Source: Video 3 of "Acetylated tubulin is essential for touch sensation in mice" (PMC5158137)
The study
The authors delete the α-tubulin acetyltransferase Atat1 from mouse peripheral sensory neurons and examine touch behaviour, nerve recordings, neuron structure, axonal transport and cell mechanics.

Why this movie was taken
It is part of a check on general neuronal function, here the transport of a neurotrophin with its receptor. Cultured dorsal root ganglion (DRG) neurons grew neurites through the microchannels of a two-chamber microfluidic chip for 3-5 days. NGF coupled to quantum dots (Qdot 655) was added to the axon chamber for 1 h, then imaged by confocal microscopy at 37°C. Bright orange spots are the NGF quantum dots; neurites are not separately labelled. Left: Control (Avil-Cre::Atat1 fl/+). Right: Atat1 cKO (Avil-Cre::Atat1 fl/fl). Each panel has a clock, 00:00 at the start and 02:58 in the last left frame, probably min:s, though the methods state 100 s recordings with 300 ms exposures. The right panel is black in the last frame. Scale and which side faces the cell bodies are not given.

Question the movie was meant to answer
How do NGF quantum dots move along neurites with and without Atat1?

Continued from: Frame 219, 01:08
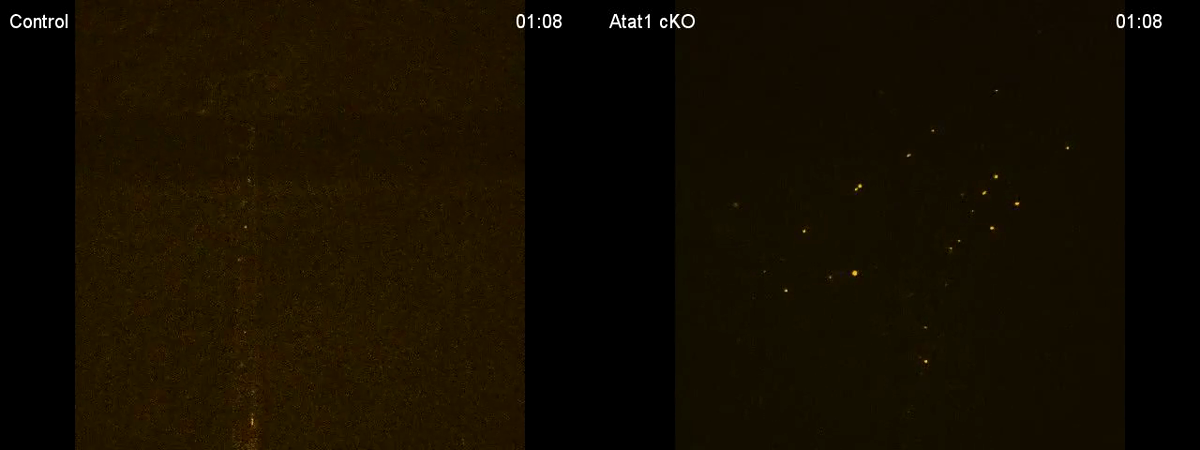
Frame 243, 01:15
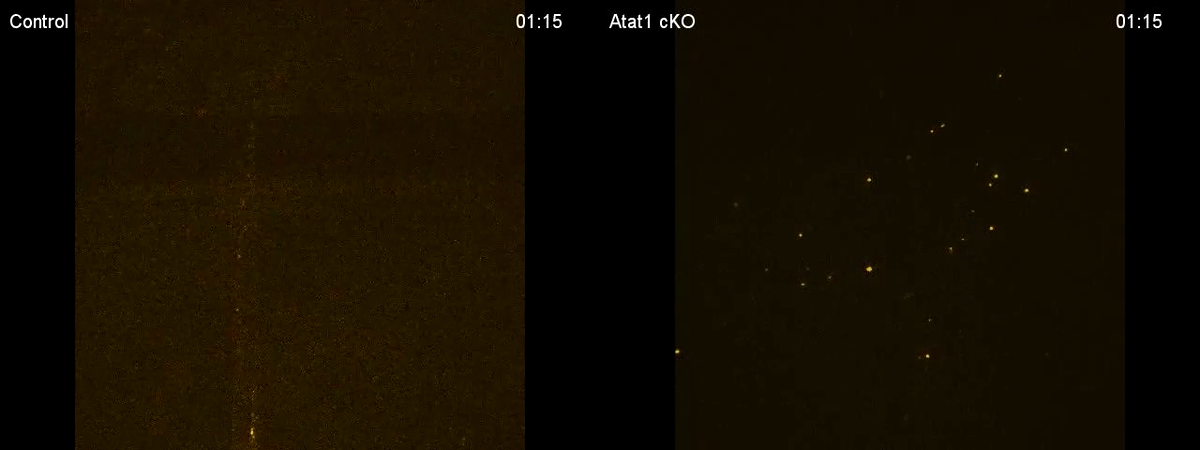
Endosomes that had been moving almost in step now split up in the Atat1 cKO, so any link between them, as suggested earlier, was not lasting. The fainter member of the close pair draws ahead from about 01:09 and keeps running, while the brighter one advances until about 01:11 and then stalls. Motor activity on each cargo probably set this divergence. Ahead of them, another endosome runs up to a parked one, overlaps it at about 01:12 and emerges beyond it by 01:15, so passing can take only seconds.

The recent reverser stays almost still until about 01:14, then slips back slightly, while the faint backward runner on the steeper neurite continues away from the presumed cell bodies. A new NGF-Qdot appears at the presumed distal edge, consistent with continuing supply.

Backward movement is not peculiar to loss of Atat1. In the control, the lowest bright endosome slides steadily backward from about 01:08 to 01:15, undoing much of its earlier advance, while parked neighbours hold position. Kinesin or slippage of its motors could explain this. Some faint control puncta vanish and reappear in place, so blinking or low signal could explain earlier disappearances.

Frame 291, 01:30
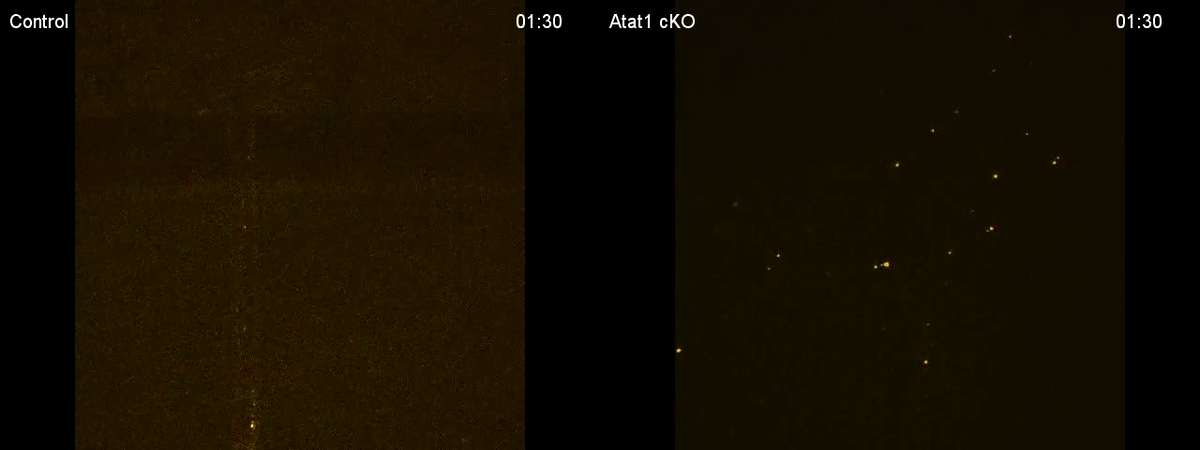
Signalling endosomes keep running past parked cargo in the Atat1 cKO, again with no sign of a block. One passes its parked neighbour at about 01:18 to 01:20 along what appears to be the same neurite and runs well clear, slowing after 01:27. Another passes a stationary punctum on the oblique line near 01:20, then stalls from about 01:25, while the endosome ahead keeps running. Several fixed neighbours exclude drift.

The largest punctum creeps until about 01:25 and stops, and two fainter endosomes close in behind it almost in file. One of these had been parked on the same neurite until about 01:17, so parked cargo can restart. The reverser travels backward most of the interval, slowing after 01:25, so retrograde bias is not absolute; kinesin or an oppositely oriented neurite could explain it. Near the leading side, another slips back slightly as an endosome approaches it.

In the control, the lowest bright endosome turns forward again until about 01:20, recovering the ground it had lost, so its reversal was temporary. The upper leader, after a pause, runs on to a parked punctum by about 01:22 and stays there. One punctum becomes bright between 01:15 and 01:18 and then stays put, so blinking, refocus or arrival are all possible. Low control signal still prevents a fair comparison of speed or pausing.

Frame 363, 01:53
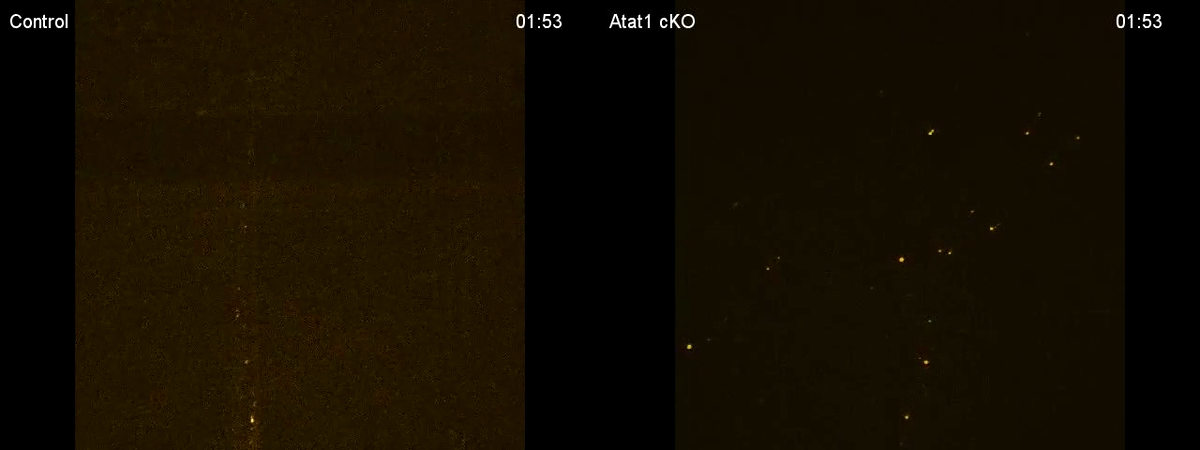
Signalling endosomes switch from pausing to running at different moments in both genotypes, and faster cargo still gets past slow cargo without Atat1. In the Atat1 cKO, the two faint endosomes that were closing on the largest punctum appear ahead of it in turn, one by 01:34 and the other by 01:38, so the halted cargo did not block them on what looks like one neurite. A bright endosome that had been parked since the movie began starts to run at about 01:35, so even long stillness can be a pause. The largest punctum moves off after about 01:45, as does one near the edge of the field that had been parked. Dynein re-engaging on each cargo probably restarts them.

Other cKO endosomes lose momentum: one runs steadily to a parked neighbour and is barely separable from it by 01:53, another stalls after 01:45, and the reverser halts beside a faint punctum at about 01:35. A faint endosome on the steeper neurite, parked until about 01:31, instead leaves backward. New NGF-Qdot enters from the presumed distal side at about 01:47.

In the control, an endosome leaves the slow, lowest bright punctum from about 01:35 and runs ahead. Another speeds up after about 01:44 and closes on a parked punctum. Stop-and-go transport is therefore common to both genotypes.

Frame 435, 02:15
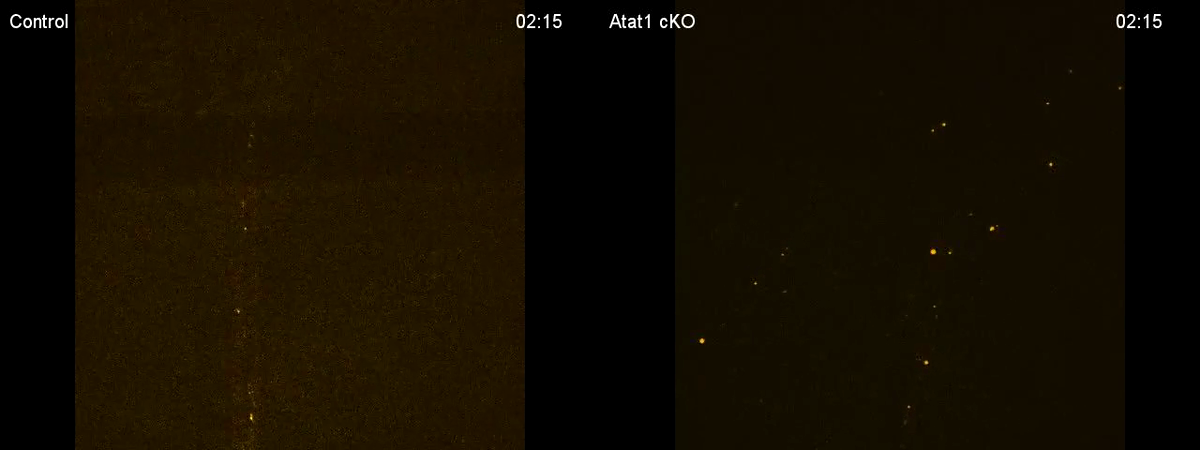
Signalling endosomes moving in opposite directions now cross on nearly the same path in the Atat1 cKO without stopping each other. The reverser moves slowly backward for most of the interval; a faint forward runner pauses just behind it, overlaps it at about 02:08 and appears ahead by 02:11. This resembles dynein-driven cargo meeting kinesin-driven cargo, although antiparallel neurites within a bundle remain possible.

On the oblique line, one endosome passes a parked neighbour near 01:56, runs to the next by 02:08 and seems to edge past it. The largest punctum advances with a pause around 02:08 to 02:11. Near the leading side, one endosome waits until after 02:08 before running, while another runs steadily and slows after 02:11. The pair barely separable at 01:53 comes apart, favouring overlap over fusion.

In the control, an endosome runs forward from 01:53 to about 02:08, then turns and drifts slowly backward, so a run can end in reversal with Atat1 present. Another draws up to a parked punctum by about 01:57 and stays unresolved from it, unlike the cargo that passed there earlier. Sustained transport thus continues without Atat1, and reversal occurs in both cultures, but this uneven signal still cannot settle relative speed.

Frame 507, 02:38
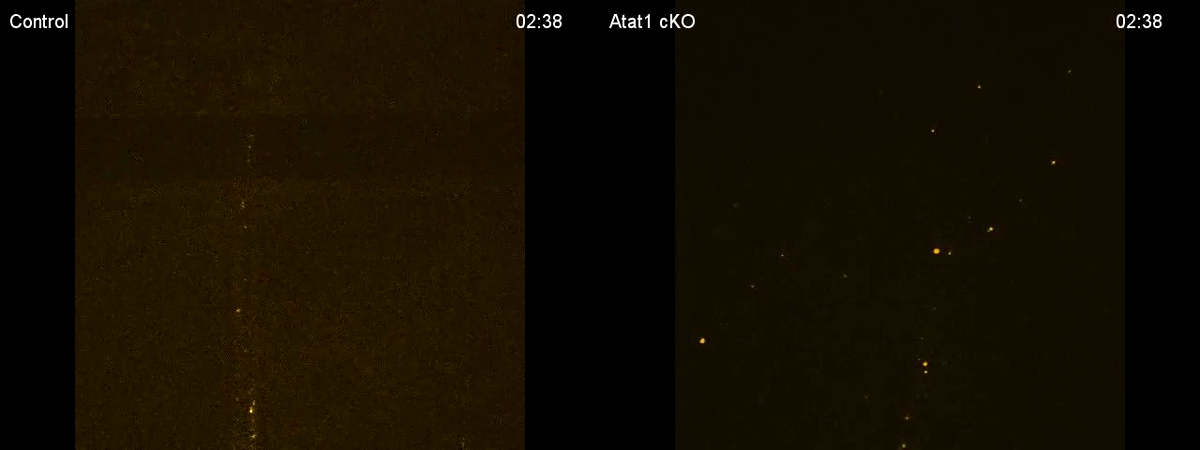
Signalling endosomes continue out of the field in the Atat1 cKO: two that were present from the start leave on the leading side, one by 02:19 and the other after 02:30, while fresh NGF-Qdots enter from the presumed distal side. A third endosome pauses a little short of where the second had slowed around 02:15.

On the oblique line, the endosome that was edging past its bright neighbour runs clear, so it did pass. Another leaves a stationary partner in a nearly continuous run, and one near the distal side closes in behind a parked punctum. A fainter endosome surges between 02:26 and 02:30 and then slows. Dynein engagement thus still seems set cargo by cargo. The reverser, almost still, slips slightly backward again after 02:30.

In the control, the endosome that had turned at about 02:08 keeps drifting backward, fastest between about 02:22 and 02:27, and then holds position. A faint one farther along the file also backs up a little after 02:25, while parked neighbours stay fixed. Kinesin winning temporarily, or an oppositely oriented neurite, could explain both. The lowest bright punctum slips back briefly near 02:24, then creeps on, with a new endosome behind it. Neither genotype shows a block, and both show reversals, but relative speed remains open.

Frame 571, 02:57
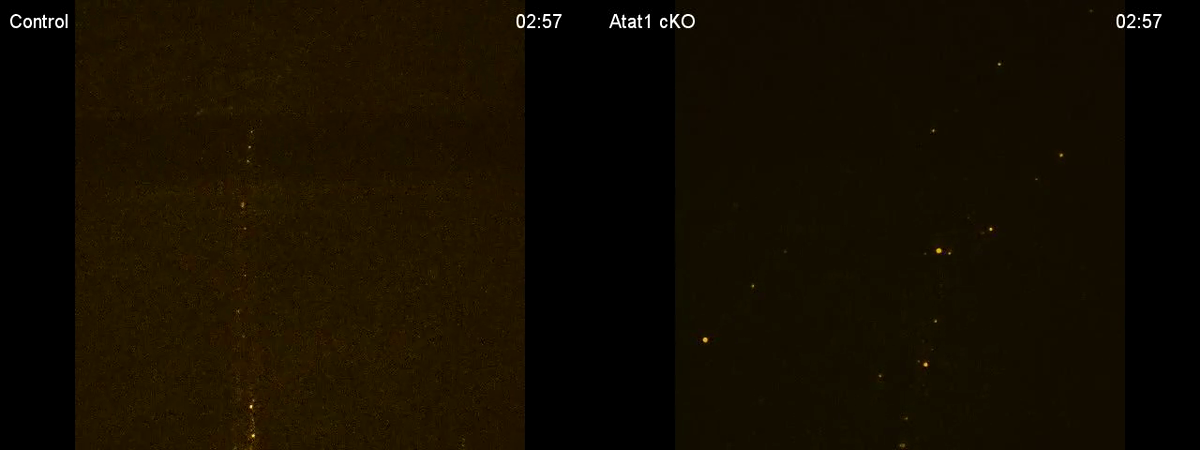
Signalling endosomes still pass parked cargo and run on to the end of the shared record without Atat1. In the Atat1 cKO, the endosome that had closed in behind a parked punctum draws level at about 02:44, is clearly ahead by 02:48 and keeps advancing, so it was only briefly beside that cargo. An endosome on the oblique line waits until about 02:47 and then runs, while one near the distal side runs until then and stalls. Two others advance steadily, one almost leaving the field. Dynein engaging each cargo separately remains the simplest explanation.

In the control, the endosome that had drifted backward holds still until about 02:48 and then runs forward again, nearly regaining the point where it had turned. One cargo can thus switch direction twice, which fits changing dynein and kinesin engagement better than a misoriented neurite. The lowest bright endosome creeps, mostly early, beside parked cargo; faint signal probably hides much of the traffic.

Across the movie, both genotypes show mainly forward stop-and-go transport with some reversals, so Atat1 is not required for moving NGF. Mean speed, pausing and reversal frequency need measured tracks from many neurites.

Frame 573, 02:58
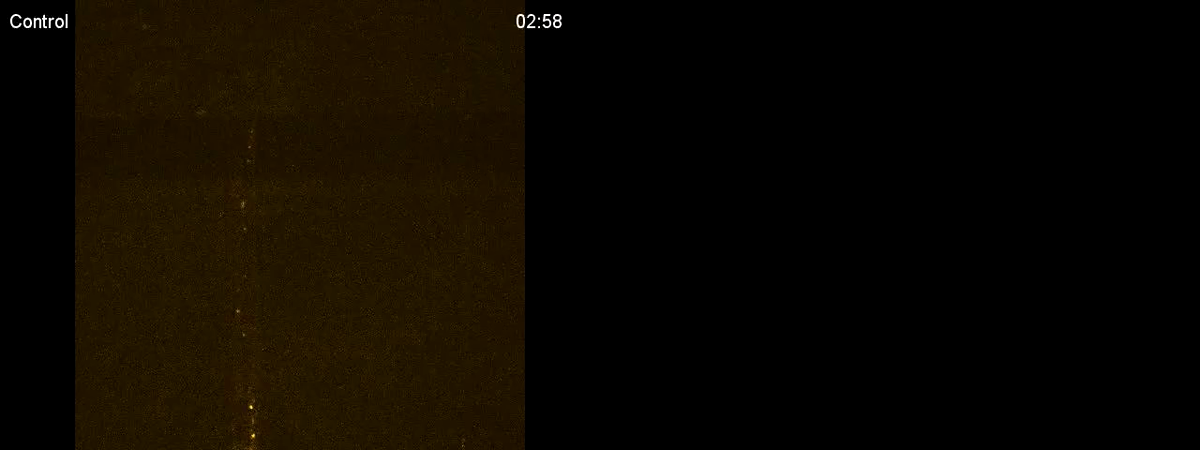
Signalling endosomes show no new behaviour over this last second. In the Atat1 cKO, a couple of endosomes on the presumed distal side edge forward by steps barely above jitter, in the same direction as their earlier runs, while the bright parked cargo stays put. The cKO record then ends and its panel goes black, which says nothing about NGF-Qdot loss or arrest. Control endosomes hold position along the file, and their slight dimming comes with the background.

The last cKO view thus still fits intermittent dynein-driven transport, with moving cargo beside paused cargo. What the movie shows is that Atat1 is not required for moving NGF. Extending this to lysine-40 acetylation, which elsewhere is reported to help recruit motors (PMC8497606), assumes the mark is gone from these axons, which is not imaged here. The retrograde direction is likewise inferred, since the cell bodies are not visible.

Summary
Sensory axons bring NGF's survival signal to distant cell bodies: from other work, NGF enters with TrkA, and dynein pulls the signalling endosomes along microtubules (PMC6282995). In both cultures, NGF-Qdots are already moving by 00:05, mostly one way in each, as expected for dynein, although the cell bodies are not visible. Each endosome keeps its own schedule of runs and pauses. In the Atat1 cKO, the bright central punctum waits, then steps forward near 00:05 and 00:26, and another parked from the start runs only from 01:35. Moving cargo passes parked cargo in both genotypes (control by 00:16, 00:28 and 00:52; cKO at 00:23 and 01:18–01:20). A cKO cluster formed at 00:53 resolves by 00:56. Both genotypes also show reversals. One cKO endosome moves backward in bouts from about 00:10 to 02:34, over about a third of the field's width. In the control, one slides back from 01:08 to 01:15 and recovers, and another turns at 02:08, drifts back until 02:27 and runs forward again from about 02:48. Cargo leaves and enters the cKO field, and transport continues until its record ends near 02:58.

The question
The movie answers this partly. NGF-Qdots move along neurites in both genotypes by stop-and-go, mainly forward runs with occasional reversals, and do so to the end of the record. Loss of Atat1 therefore causes no evident block, assuming these particular neurons recombined the gene; acetylation is not imaged. Whether speed, pausing or reversal frequency is normal remains open. The cKO shows longer displacements on screen, but it offers several crossing neurites on a dark background, whereas the control offers one dim, narrow file in noise. There is one field per genotype and no scale. Retrograde direction is inferred.

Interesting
1. Cargo passes parked cargo in both genotypes. In the control, one endosome passes slightly to the side of a parked one (00:14–00:16), while another passes the same one along its own line (00:51). In the cKO, some neighbours lie on different neurites, but others pass on what looks like a single path (01:18–01:20, 01:32–01:36). Passing is fairly certain; parallel microtubules and tightly bundled neurites cannot be told apart. Membrane labelling with super-resolution microtubule imaging would distinguish them.

2. Endosomes reverse for many seconds with and without Atat1, and a cKO reverser crosses a forward runner at about 02:08. Kinesin may win temporarily, or antiparallel neurites may share the path; the control endosome that switches direction twice favours motor switching. Rab5 endosomes in hippocampal axons also move both ways with a retrograde bias (PMC6385319). Sparse neurite labelling, an EB3 plus-end marker and tracking across many axons of both genotypes would test whether reversal frequency differs.

3. The largest cKO punctum leaves a parked fainter companion behind by about 00:58, yet that companion starts at 01:17 and overtakes it by 01:34. Which cargo is faster thus changes with time, so motor engagement may matter more than load. This is a guess from one encounter, since identities blur at contact. Correlating Qdot intensity with speed, with co-imaged TrkA and Rab7, would test it.

